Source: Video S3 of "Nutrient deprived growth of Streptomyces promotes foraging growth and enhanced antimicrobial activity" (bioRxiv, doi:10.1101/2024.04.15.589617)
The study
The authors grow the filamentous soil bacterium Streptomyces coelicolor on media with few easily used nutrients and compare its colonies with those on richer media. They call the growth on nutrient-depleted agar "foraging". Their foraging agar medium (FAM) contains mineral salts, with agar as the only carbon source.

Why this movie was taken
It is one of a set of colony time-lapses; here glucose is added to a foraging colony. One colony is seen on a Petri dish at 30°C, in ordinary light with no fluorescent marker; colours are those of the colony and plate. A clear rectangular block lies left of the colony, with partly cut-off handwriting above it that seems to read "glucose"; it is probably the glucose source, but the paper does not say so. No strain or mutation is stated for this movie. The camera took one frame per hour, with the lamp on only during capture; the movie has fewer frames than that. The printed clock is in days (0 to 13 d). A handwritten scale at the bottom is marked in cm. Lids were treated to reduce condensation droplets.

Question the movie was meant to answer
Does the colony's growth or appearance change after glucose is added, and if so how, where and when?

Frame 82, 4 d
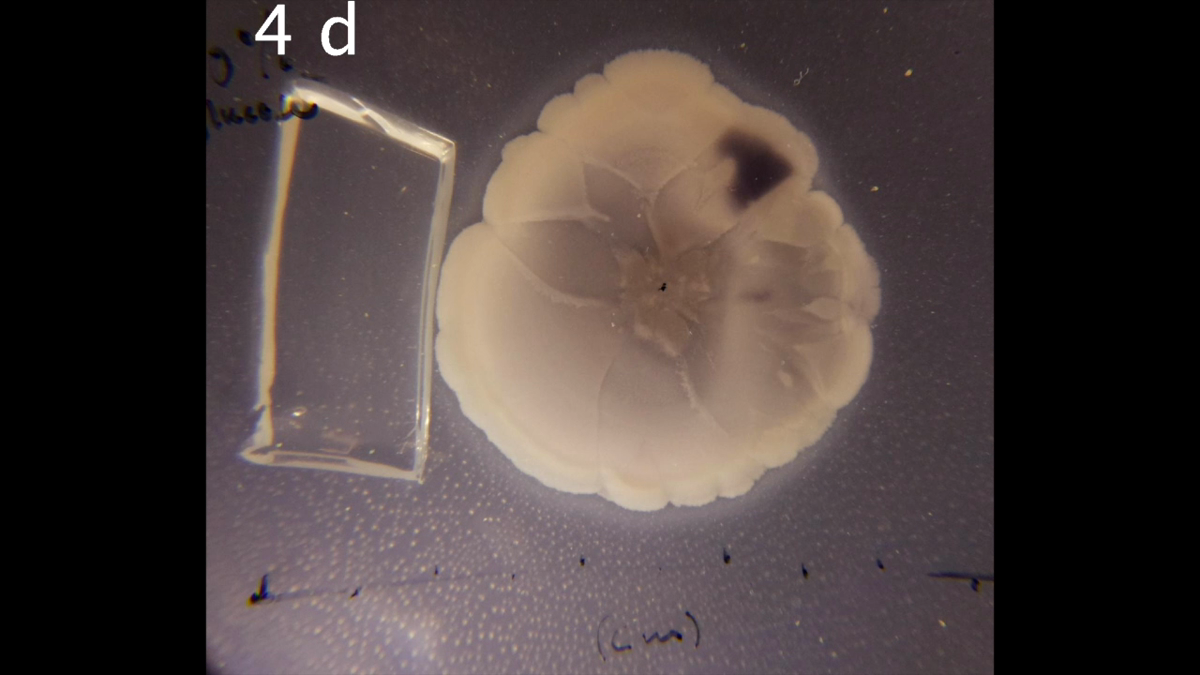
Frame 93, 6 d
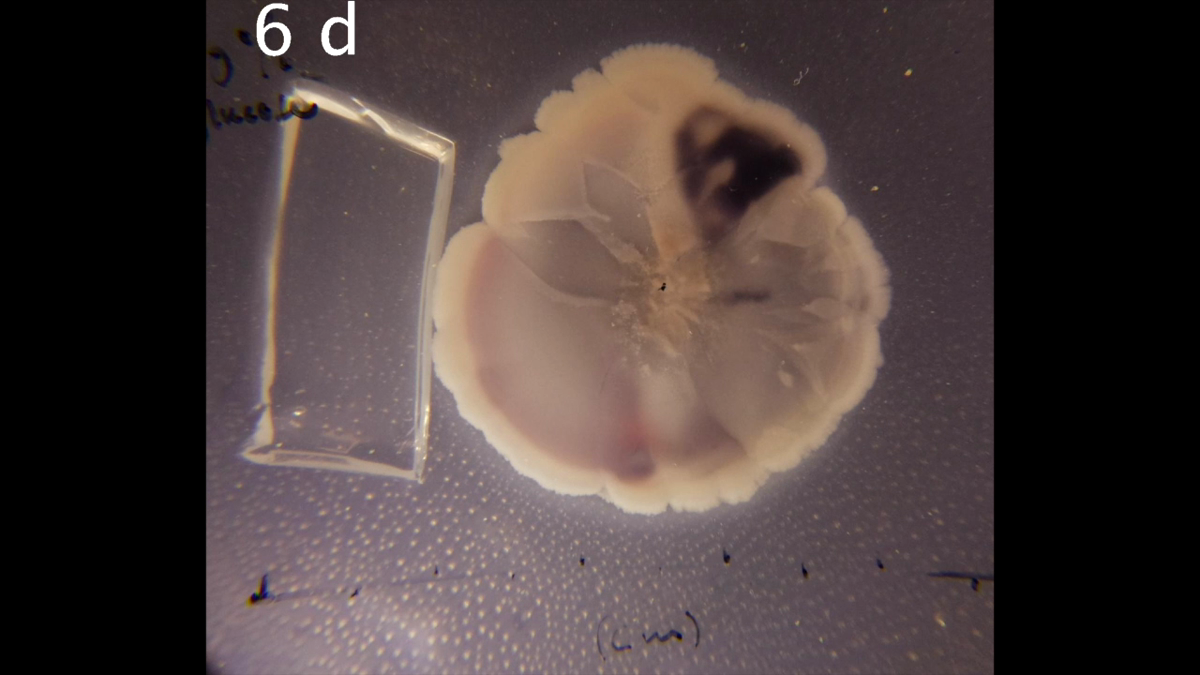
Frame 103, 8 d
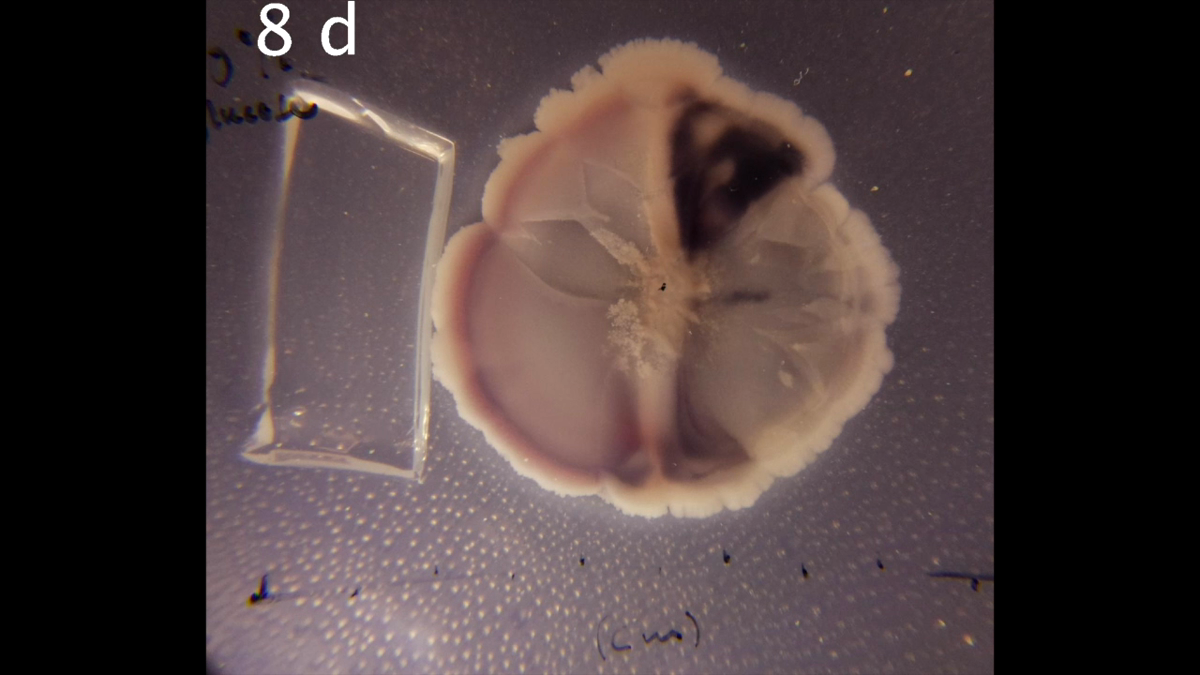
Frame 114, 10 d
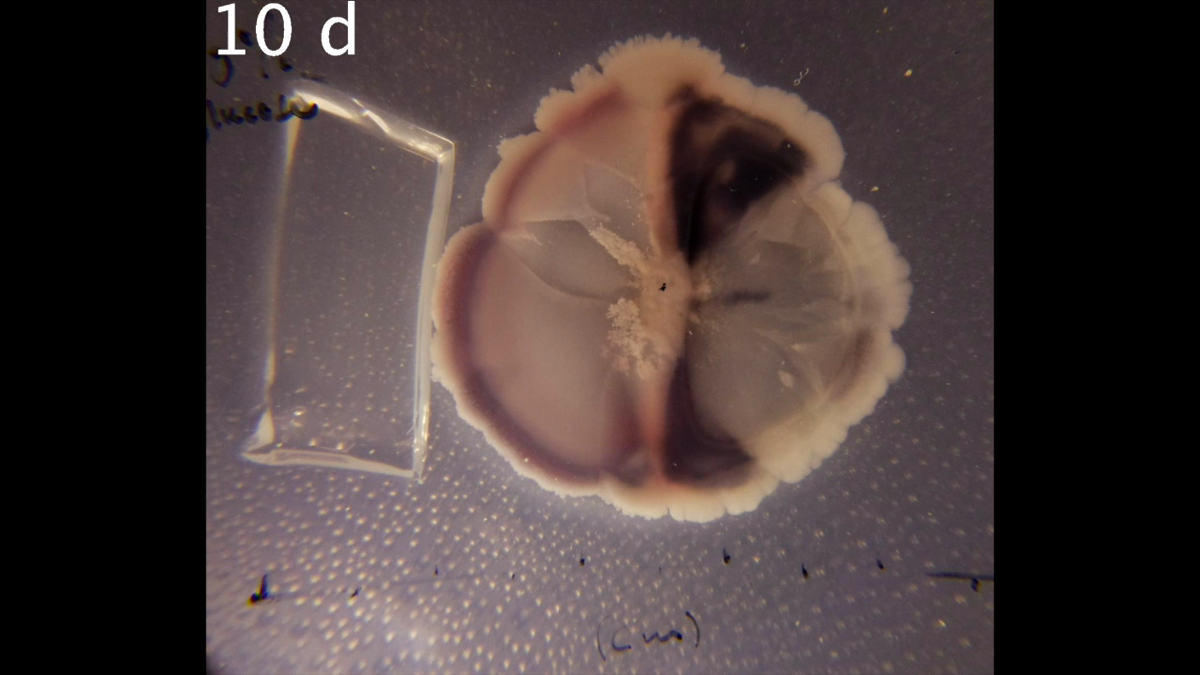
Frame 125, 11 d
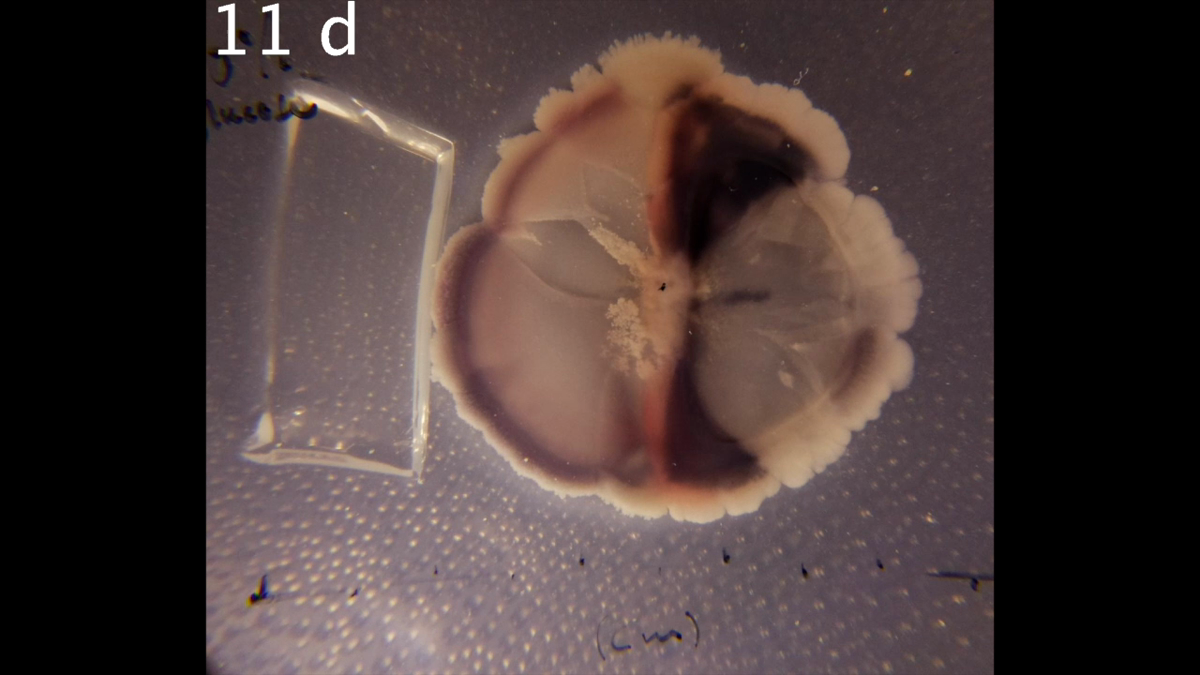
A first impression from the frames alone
Arrest of spreading travels round the margin, away from the block. Frames: the block-facing edge nearly stops at about 5-7 d, upper and lower margins at about 8-10 d and far shoulders at about 11-12 d, while the far end keeps advancing. Richer food might be expected to speed growth, so arrest nearest the probable source is notable. Established knowledge: glucose represses agarase genes in this species. Inference: sugar may switch hyphae out of foraging into local growth; acid or depletion of another nutrient could do the same.

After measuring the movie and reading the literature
Colony spreading stops on the block side first
In the one colony filmed beside a block that was probably sugar, the half of the edge nearer the block stopped spreading after about six days and the stop then moved round to the far shoulders over the next six, while the far tip kept growing; in the one film with a protein-digest block no part of the edge stopped.

What is missing comes first: one glucose colony, no plain-agar or sucrose block, and no measure of sugar, pH or agar digestion. The pattern is seen; its cause is inferred.

A foraging Streptomyces colony creeps through agar that is its only carbon source. In Video S3 a block, marked +G in Fig. 2E, lies to its left. The first reader saw spreading stop nearest the block and the stop travel round the margin. Measurement confirms the order at large scale and corrects its start.

For about three days most sides advance alike (median 0.34 mm/d). The near side then brakes and is nearly still by day 6. The stop later reaches top and bottom at about day 8-10 and the far shoulders at 11-12. In all, 211 of 309 tracked angles stop; the far tip does not, ending near 0.4 mm/d. Arrest day follows distance from the block overall (rho 0.88), and a fit that does not know where the block is points within about 5 degrees of it. But this order comes from margin beyond 12 mm (rho 0.90). Closer in it is weak (0.24), reversed on the lower arm, and the arc touching the block is not the first to stop. So much of the near side stops at about the same time, and only then does arrest spread outward. Mid-margin speed also dips and recovers before stopping.

Video S4, with a tryptone block in the same layout, is the best comparison. That colony thickens and blackens, yet 0 of 180 angles stop in 13 days, although its near side is slower. Video S2, without a block, advances steadily by eye. In these single films a block, pigment or richer growth was not enough to stop the edge.

Glucose or its metabolism is the likeliest cause: the paper reports that glucose in the agar inhibits foraging and sucrose does not. The lag of five to six days beside the block argues against sugar arrival alone. Acid in weakly buffered ammonium medium, repression of agar use, and exhaustion of another nutrient all remain. Redder pigment in S3 than S4 hints at acid only. Lobe identity predicts arrest about as well as distance and is confounded with it. Growth continuing unseen beyond the edge is not excluded.

The preprint already states that glucose halts foraging, and glucose repression of Streptomyces exploration is known. What I did not find in print is the lag, the near-side plateau, the later order, and the contrast with tryptone, which the preprint groups with glucose.

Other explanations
Likelihoods are for the proximate cause and are judgements.
1. Acid from glucose metabolism, ~35%. For: lag; FAM has ammonium sulphate and little phosphate (recipe); pigment is redder in S3, bluer in S4, which would fit actinorhodin in more acid agar. Against: red prodiginine may explain the colour; no pH data.
2. Catabolite repression of agar use, ~30%. For: known glucose repression; sucrose result. Against: 5-6 d lag and no early stop at the block.
3. Glucose-fuelled dense growth exhausts another nutrient at the rim, ~20%. Fits lag, thickening and the near-simultaneous near-side stop. Untested.
4. Lobe or sector identity, ~8%. Lobe alone gives R2 0.88, slightly above distance (0.83), but lobe and position are confounded; within lobes distance still predicts (r 0.52).
5. Contact, drying, osmotic or plate-side effect, ~7%. Contact reaches only the 157-207 deg arc. S4 argues against a block as such, but its own near-side slowing is unexplained.
6. Pigment or antibiotic as cause, disfavoured: onset does correlate with arrest (rho 0.70, n=202, median 0.8 d after), but lags span -3.2 to +2.2 d, the upper-right sector blackens from ~4 d and spreads to ~11-12 d, and S4 blackens without stopping.
7. Visible edge stops while submerged hyphae go on: not excluded; a halo ~+20 grey levels 8 px out appears by frame 81 and rises only slightly later.

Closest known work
Nearest: the source preprint (opened), same colony and the general statement that glucose halts foraging. Nearest independent paper: PMC5207766 (opened, passages): S. venezuelae exploration starts when yeast depletes glucose and is inhibited by acidification; same sugar and acid logic, other species and growth mode, with no sugar block beside a spreading colony in the passages read. PMC11005364 (opened, passages): says abundant glucose represses exploration; S. coelicolor did not explore there on YP or YPG. Seen as search abstracts only: PMC4848846 (carbon catabolite regulation in S. coelicolor), PMC12323332 (acidified medium in an mtrA mutant).
Left as new: the lag, near-side plateau and later ordered stop in one colony, and the contrast with the tryptone film. Eight searches of openly licensed titles and abstracts found no such report; this is a limited search.

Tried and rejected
First tracker ran off the image top and onto the block rim; masked in a check, contact arc excluded and read by eye. Camera drift and repeated frames rejected. Early displacement (rho 0.40), final radius (0.59) and starting radius (-0.39) predict arrest less well than distance. A smooth wave starting at the block rejected by the within-12-mm test. Diffusive and linear timing not separable. S2 automatic speeds failed and are unused.

